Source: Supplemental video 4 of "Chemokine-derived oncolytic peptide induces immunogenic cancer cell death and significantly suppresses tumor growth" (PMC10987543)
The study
The authors test how cultured cells and mouse tumours respond to CKS1, a synthetic 24-amino-acid peptide derived from the CXCL1 chemokine and originally described as anti-angiogenic. CKS1 is predicted to have a positively charged, amphipathic helix.

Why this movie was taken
It follows the morphology of live cells after the peptide is added. 4T1 mouse mammary carcinoma cells were stained with calcein-AM (green), which labels the cytosol, put in serum-free medium and treated with 100 µM CKS1. The peptide itself carries no fluorescent tag here. Single panel, confocal microscope, one frame every 10 s. The clock at top left (min:s) gives time after CKS1 was added and runs from 00:00 to 26:50. Scale bar 10 µm. There is no untreated cell for comparison in this movie. Brightness and contrast were adjusted by the authors.

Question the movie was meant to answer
Do the shape of the cell and the amount and distribution of the green cytosolic label change after CKS1 is added, and if so how and when?

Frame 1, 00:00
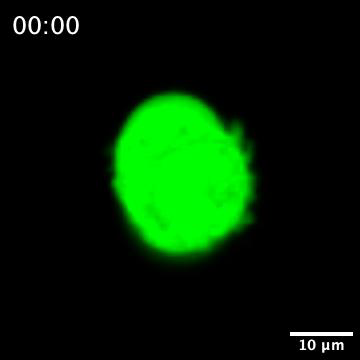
The 4T1 mammary carcinoma cytoplasm is still a sealed, living compartment at the moment the peptide arrives. Calcein-AM crosses the plasma membrane uncharged, and cytosolic esterases cleave it to calcein, a charged molecule of about 620 Da that an intact bilayer retains. The dye therefore reports both enzyme activity during loading and membrane integrity now. Here it fills the whole rounded mass, about 22 by 26 µm, with none detectable outside, although the signal is close to saturation, so a small early loss could go unnoticed.

Small organelles or vesicles probably exclude the dye, leaving the faint dim patches. A shallow arc crosses the interior and runs toward an indentation in the surface, so it may be the contact between two closely pressed cells; part of a nuclear envelope is the alternative, since calcein is small enough to pass nuclear pores. Short, spiky protrusions line one flank, probably actin-supported filopodia, microvilli or retraction fibres; the cortex is smooth elsewhere, without large blebs.

Normally, the membrane, the cortical actin beneath it and ion pumping together hold volume and shape. CKS1's predicted cationic, amphipathic helix could insert into anionic lipid and breach that barrier, or the peptide could act through receptors and slower signalling. Swelling, blebbing and the timing of any calcein loss should help separate these.

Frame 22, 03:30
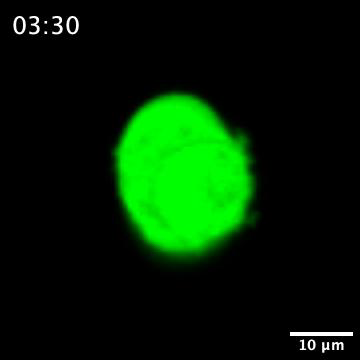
The 4T1 cytoplasm keeps its barrier to calcein for the first three and a half minutes: it stays filled with dye, no cloud appears outside, and there is no swelling or blebbing. A sudden, large breach on contact with CKS1 is therefore unlikely. Smaller pores that pass ions and water, or peptide gathering on the membrane without yet opening it, remain possible.

The surface does change slightly. The spiky protrusions on one flank gradually become shorter and blunter, the few on the opposite side nearly vanish, and that opposite edge draws in by about 0.4 µm. Actin in the protrusions may be disassembling or retracting, though a small focus shift could contribute.

The arc now continues as a faint rounded outline that reaches the surface at the indentation. A contact between two pressed cells would end there, whereas a nuclear envelope need not, so a cell boundary is at least as likely. Dim patches, probably organelles that exclude dye, lie on both sides of it. The clearer contrast could mean slight dye loss, but bleaching or focus would do the same.

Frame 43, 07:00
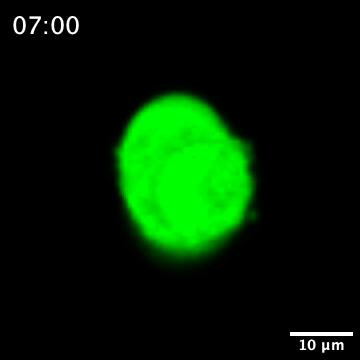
The 4T1 mass holds its volume and nearly all of its calcein at seven minutes: its outline is almost unchanged, with no swelling, blebs or dye cloud outside. If CKS1 has opened small pores, ion pumping and the cortex are probably still compensating. Peptide could equally be building up on the membrane without yet opening it.

Inside the arc, a smooth, bright oval now stands out, with mottled cytoplasm on its far side and beyond the arc. The smooth oval is probably a nucleus: calcein equilibrates through nuclear pores, but dye-excluding organelles lower the signal only in cytoplasm, so a small overall fall would bring that region below saturation first. The arc itself remains as well explained by a boundary between two cells. The fall fits slow leakage, but bleaching would look the same, and nothing here requires dye to be moving into the nucleus.

The surface continues its slow change: the spikes on the flank merge into a low, blunt fringe, one lower protrusion shrinks to a faint dot, and the opposite edge draws in by about another quarter micrometre. Continued actin retraction is likely, although dye loss from such thin structures could also hide them.

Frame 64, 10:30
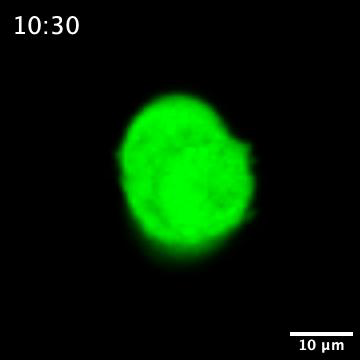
The 4T1 mass is still closed at ten and a half minutes, but its calcein signal is now falling slowly throughout. The mottling spreads across the cytoplasm, and part of the smooth, probably nuclear area, until now saturated, also dims and becomes grainy. Loss from both is expected if calcein exchanges through nuclear pores and the shared pool shrinks. The decline is gradual, without a step, so a few small or short-lived lesions in the plasma membrane could explain it, but bleaching from repeated scanning still could too.

Volume control seems to hold, as there is neither swelling nor blebbing; if anything the outline is slightly smaller, the flank opposite the spikes having drawn in by about 1 µm since the start. Some of that may be only apparent, because an edge looks wider while the dye is saturated. The thin margin beside the rounded body on that flank dims most, by about a tenth since seven minutes, perhaps through thinning. The indentation deepens slightly, consistent with local cortical contraction or two cells rounding up against each other. Short projections remain on the spiky flank, and the lower one persists faintly, so most of the change in protrusions came early.

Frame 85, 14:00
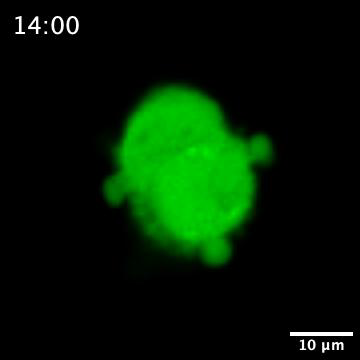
The 4T1 mass starts to bleb and swell as its calcein dims faster, so volume control and cortex now seem to be failing together. The signal falls by about a tenth between 11:30 and 12:30 in the upper lobe and the rounded body alike, and by about a third in the thin margin beside the body. Bleaching at a constant scan rate should not accelerate, so leakage through plasma-membrane lesions probably begins or grows here. After 12:30 the dye dims by roughly another tenth, but the section widens by about as much and its summed signal stays level: dilution by entering water could explain this later part without further leakage.

The first bleb rises from the smooth flank by 12:00 and slowly enlarges; two more, each about 4 µm across, swell out between 13:20 and 14:00. Internal pressure probably pushes membrane off a weakened or detached cortex. The upper lobe also bulges outward by about 1.3 µm, supporting swelling, although actomyosin contraction could drive blebs too. The blebs hold dye, so their membranes have not burst. The first has not retracted, suggesting weak cortical repair. Bright specks near the arc are probably dye-retaining compartments unmasked as the cytosol dims.

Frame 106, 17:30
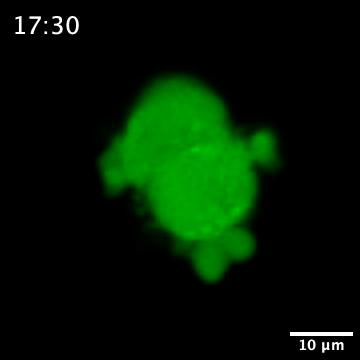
The thin margin beside the rounded body loses its dye almost at once, while the rest of the 4T1 mass goes on swelling. Its signal halves between 16:00 and 16:10 and then drains to about a quarter, and a faint out-of-focus haze beneath it vanishes at the same moment. Its neighbours dim by only 1–2% in that step and do not brighten, so the dye is not simply pushed sideways in this plane. A ragged fringe of specks stays behind. A sudden breach of a thin, separately sealed compartment would do this; detachment and retraction of a flattened cell edge is the main alternative. The upper lobe, which had been nearly steady, rises about 1 µm by 17:30, so mechanical support may have been lost with that margin.

Elsewhere the dye falls gradually in lobe, body and blebs, partly by dilution as the section keeps widening; partial leakage or bleaching must add to it, because the summed signal also declines.

The earlier blebs persist for over three minutes, whereas blebs on motile cells are typically retracted over 1–2 min by newly formed cortex (PMC4632591); cortical repair is probably failing. The lower bleb enlarges by 14:40, the side blebs gain neighbouring lobes, and a new bleb swells beside the lower one from about 16:40.

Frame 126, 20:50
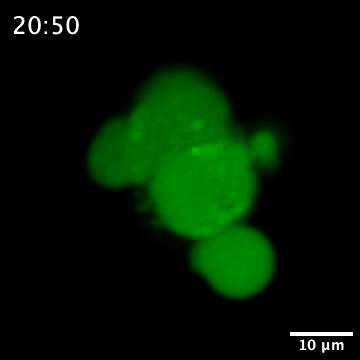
The 4T1 mass now swells through its weakest cortical sites. The newer lower bleb grows from about 5.3 to 11.1 µm across without pausing, roughly a ninefold volume gain if spherical, while its older neighbour shrinks and is largely absorbed into it. A larger bleb needs less pressure to stay inflated, so fluid may drain from the smaller one, or their bases may merge.

The lobed bleb on the opposite flank widens throughout, rounds into one dome by about 19:50, and bulges another micrometre in the last minute; the upper lobe rises about 1 µm. The rounded body does not shrink in this plane, so net water entry is more likely than redistribution of cytoplasm. Up to about 20:00 the whole section widens nearly as fast as the dye dims, so dilution accounts for most of the fading. Leaky membranes would admit salt and water; in oncosis, swelling pressure inflates membrane that has come off the cytoskeleton into blebs (PMC3513597).

From about 20:10 the upper lobe and its flank bleb dim together faster, by about 14% in 40 s against 3–4% in the body, although the lobe has stopped rising. Their barrier is probably beginning to leak. The lower bleb stays nearly as bright as the body, so its membrane still holds dye. The ragged fringe beside the body persists, as stranded remnants of the emptied margin or surviving protrusions.

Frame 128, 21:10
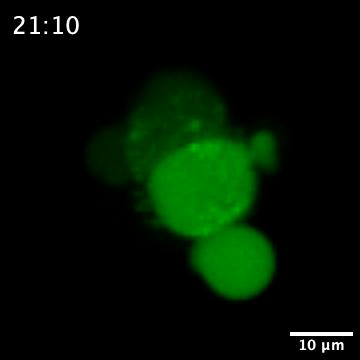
The upper cell loses its calcein barrier within about 20 s. Its lobe and flank bleb fade together from 21:00; by 21:10 the lobe has lost about half of its remaining dye and the bleb about two thirds, and both are still emptying, yet they keep roughly their size. Dilution would require large swelling and bleaching would not spare the neighbours, so a sudden, large membrane breach is likely, perhaps in or near the flank bleb, which dims most. Specks left in the lobe are probably dye-holding organelles.

The rounded body below and its lower bleb stay bright, changing by about 1%. Calcein normally diffuses through cytosol and nuclear pores within seconds, so this sharp border implies a barrier to exchange. It follows the old arc, which is therefore best read as the contact between two cells: the body is about 17 µm across, contains organelle-like mottling and carries its own blebs. A nucleus with blocked pores or bound dye would not easily explain the bright bleb. The small side bleb on the body's flank dims by about a sixth, perhaps because part of the emptying cell overlaps it out of focus.

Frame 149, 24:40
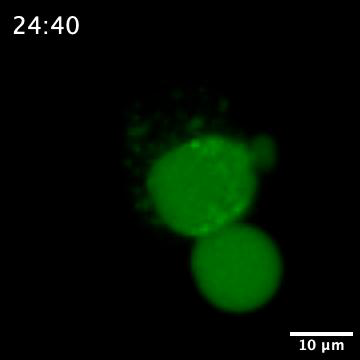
The upper cell finishes losing its soluble calcein: the lobe and flank bleb are gone from view by 21:40 and do not recover, so the breach was not resealed in time to save dye. The specks left behind barely move, suggesting that dye-holding organelles remain trapped in a cell remnant whose membrane is now invisible.

The rounded cell keeps its barrier for another three and a half minutes, strengthening the two-cell reading. This survivor still seems to take up water, because its lower bleb grows steadily from about 11.3 to 13.3 µm, absorbing its shoulder and becoming nearly spherical, while the body does not shrink in this plane. A weak cortex there would yield first to osmotic pressure. Body and bleb dim slowly together, by a little under a fifth, as expected if they share cytosol. The bleb's gain would dilute the dye by perhaps 13% if body and bleb are spheres, so dilution could explain much of this. The stranded specks also fade by about a sixth after 22:30, so bleaching probably contributes, with leakage possible. The small side bleb loses extra signal mainly while the neighbour empties, as expected if part of the neighbour overlaps it, and then fades only slightly faster than the body.

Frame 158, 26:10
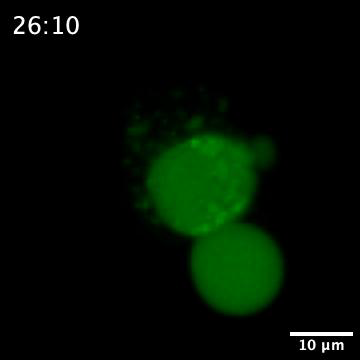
The surviving cell keeps its barrier until about 26:00, while its swelling eases. Its lower bleb widens from about 13.3 to 13.9 µm, at roughly two thirds of the previous rate, and the body does not visibly change size. Water entry may be slowing as solute leaks out and the osmotic drive falls, or the bleb may be running short of spare membrane.

Soluble calcein continues to fall gradually in body and bleb together, by about 7% up to 26:00. The bleb's gain would add only about 3–4% to total cell volume, so slow leakage or bleaching must contribute over this interval. The neighbour's stranded specks fade by a similar fraction, which favours some bleaching, though they could leak too. In the last 10 s the decline steepens, to about 6% in the bleb and 3–4% in the body against under 1% per frame just before, so the barrier is probably starting to give way.

Granules crowded toward one side of the body now stand out above the dimming cytosol, probably organelles retaining dye behind their own membranes; they lie where the dye-poor, mottled cytoplasm was in the first minutes. The smooth area opposite may be this cell's nucleus. The side bleb fades further.

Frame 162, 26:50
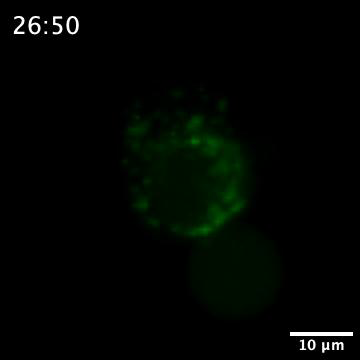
The rounded cell now loses its barrier too: within 40 s its body, nuclear region and both blebs empty of almost all soluble calcein. Dilution would need roughly sevenfold swelling, yet the lower bleb barely changes size, and bleaching would not spare the neighbour's specks beside it, which hold steady, so a large plasma-membrane permeability increase is the best explanation. The loss is progressive, by about a quarter to a half in each 10 s, and somewhat slower than in the upper lobe; fewer openings or simply more cytosol to drain would do this. Body and bleb fade in step, so dye probably mixes through their shared cytosol faster than it escapes. The bleb stays round, which favours pores, or a small hole, over a tear that collapses it.

Granules remain as a crescent around a smooth, dark, rounded area, supporting its reading as the nucleus and showing that some organelle membranes probably still retain dye.

Both cells thus bleb, swell and dim before abrupt permeabilisation, consistent with lytic, oncotic-type death. Delayed membrane disruption by CKS1 fits, but without an untreated cell, downstream signalling or imaging stress remains possible.

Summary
Living 4T1 cells trap calcein behind the plasma membrane, while ion pumping and cortical actin maintain volume and shape. What first looked like one cell was almost certainly two closely pressed cells, the early arc being their boundary rather than a nuclear envelope.

For about ten minutes both kept most of their dye, though surface spikes shortened, one flank drew in by about 1 µm and the signal slowly declined. Calcein fell faster between about 11:30 and 12:30, and blebs appeared from about 12:00. They persisted and enlarged while the whole section widened, suggesting failed cortical repair and water entry, probably through small membrane lesions; dilution explains much of the later fading. A thin margin lost its dye abruptly at 16:00–16:10, by breach or retraction. From about 16:40 a new lower bleb swelled, absorbed its neighbour and reached about 13.9 µm.

The upper cell began dimming faster at 20:10 and lost nearly all soluble calcein from 21:00 to 21:40. The lower cell kept its barrier until about 26:00, then emptied by 26:50, while granules in both retained dye. This sequence of swelling, blebbing and rupture resembles lytic, oncotic-type death (PMC3513597). Delayed membrane disruption by CKS1 is a plausible cause, but this movie does not show the peptide acting.

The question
Yes: both shape and calcein change. Shape is nearly stable through 10:30, apart from spike shortening and slight retraction of one flank. Blebs appear from about 12:00, are prominent by 17:30, and include one very large sphere at 24:40. Calcein falls gradually, faster near 12:00, abruptly in a thin margin at 16:00–16:10, then almost completely in each cell in turn, at 21:00–21:40 and 26:10–26:50. Its distribution changes from filling the cytosol to dim granules around a dark area, probably the nucleus.

The movie answers clearly that these changes follow CKS1 addition, and when. Early saturation hides small losses, and bleaching may add to the slow decline. Without an untreated cell, it only partly supports CKS1 as the cause. Companion movies of the study help: FITC-tagged CKS1 floods a 4T1 cell within about half a minute, just as blebs appear, and touching calcein-loaded cells bleb and then empty one at a time.

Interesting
1. Two apposed cells permeabilise about five minutes apart under the same peptide (confident that they are separate cells; that they are recent daughters is a guess), so they probably differ in peptide binding, repair or volume control. The margin that empties at 16:10 may be a third compartment (unsure). Membrane and DNA dyes, tagged CKS1 and many cell pairs would test this.

2. The lower cell empties over tens of seconds while its bleb stays round and almost unchanged in size. This suggests pores or a small hole rather than a tear that collapses the bleb (moderately confident). Dextrans of graded size would measure the openings; osmotic protectants should delay swelling if small pores drive it, and calcium removal would test repair.

3. Granules keep dye after the cytosol empties, so some internal membranes probably outlast the plasma membrane, although bound dye is possible (moderately confident that they are organelles, unsure which). Mitochondria in permeabilised hepatocytes can hold calcein until their pores open (PMC8395297). Mitochondrial and lysosomal markers would identify them, and selective permeabilisation of organelles should release their dye if it is free.

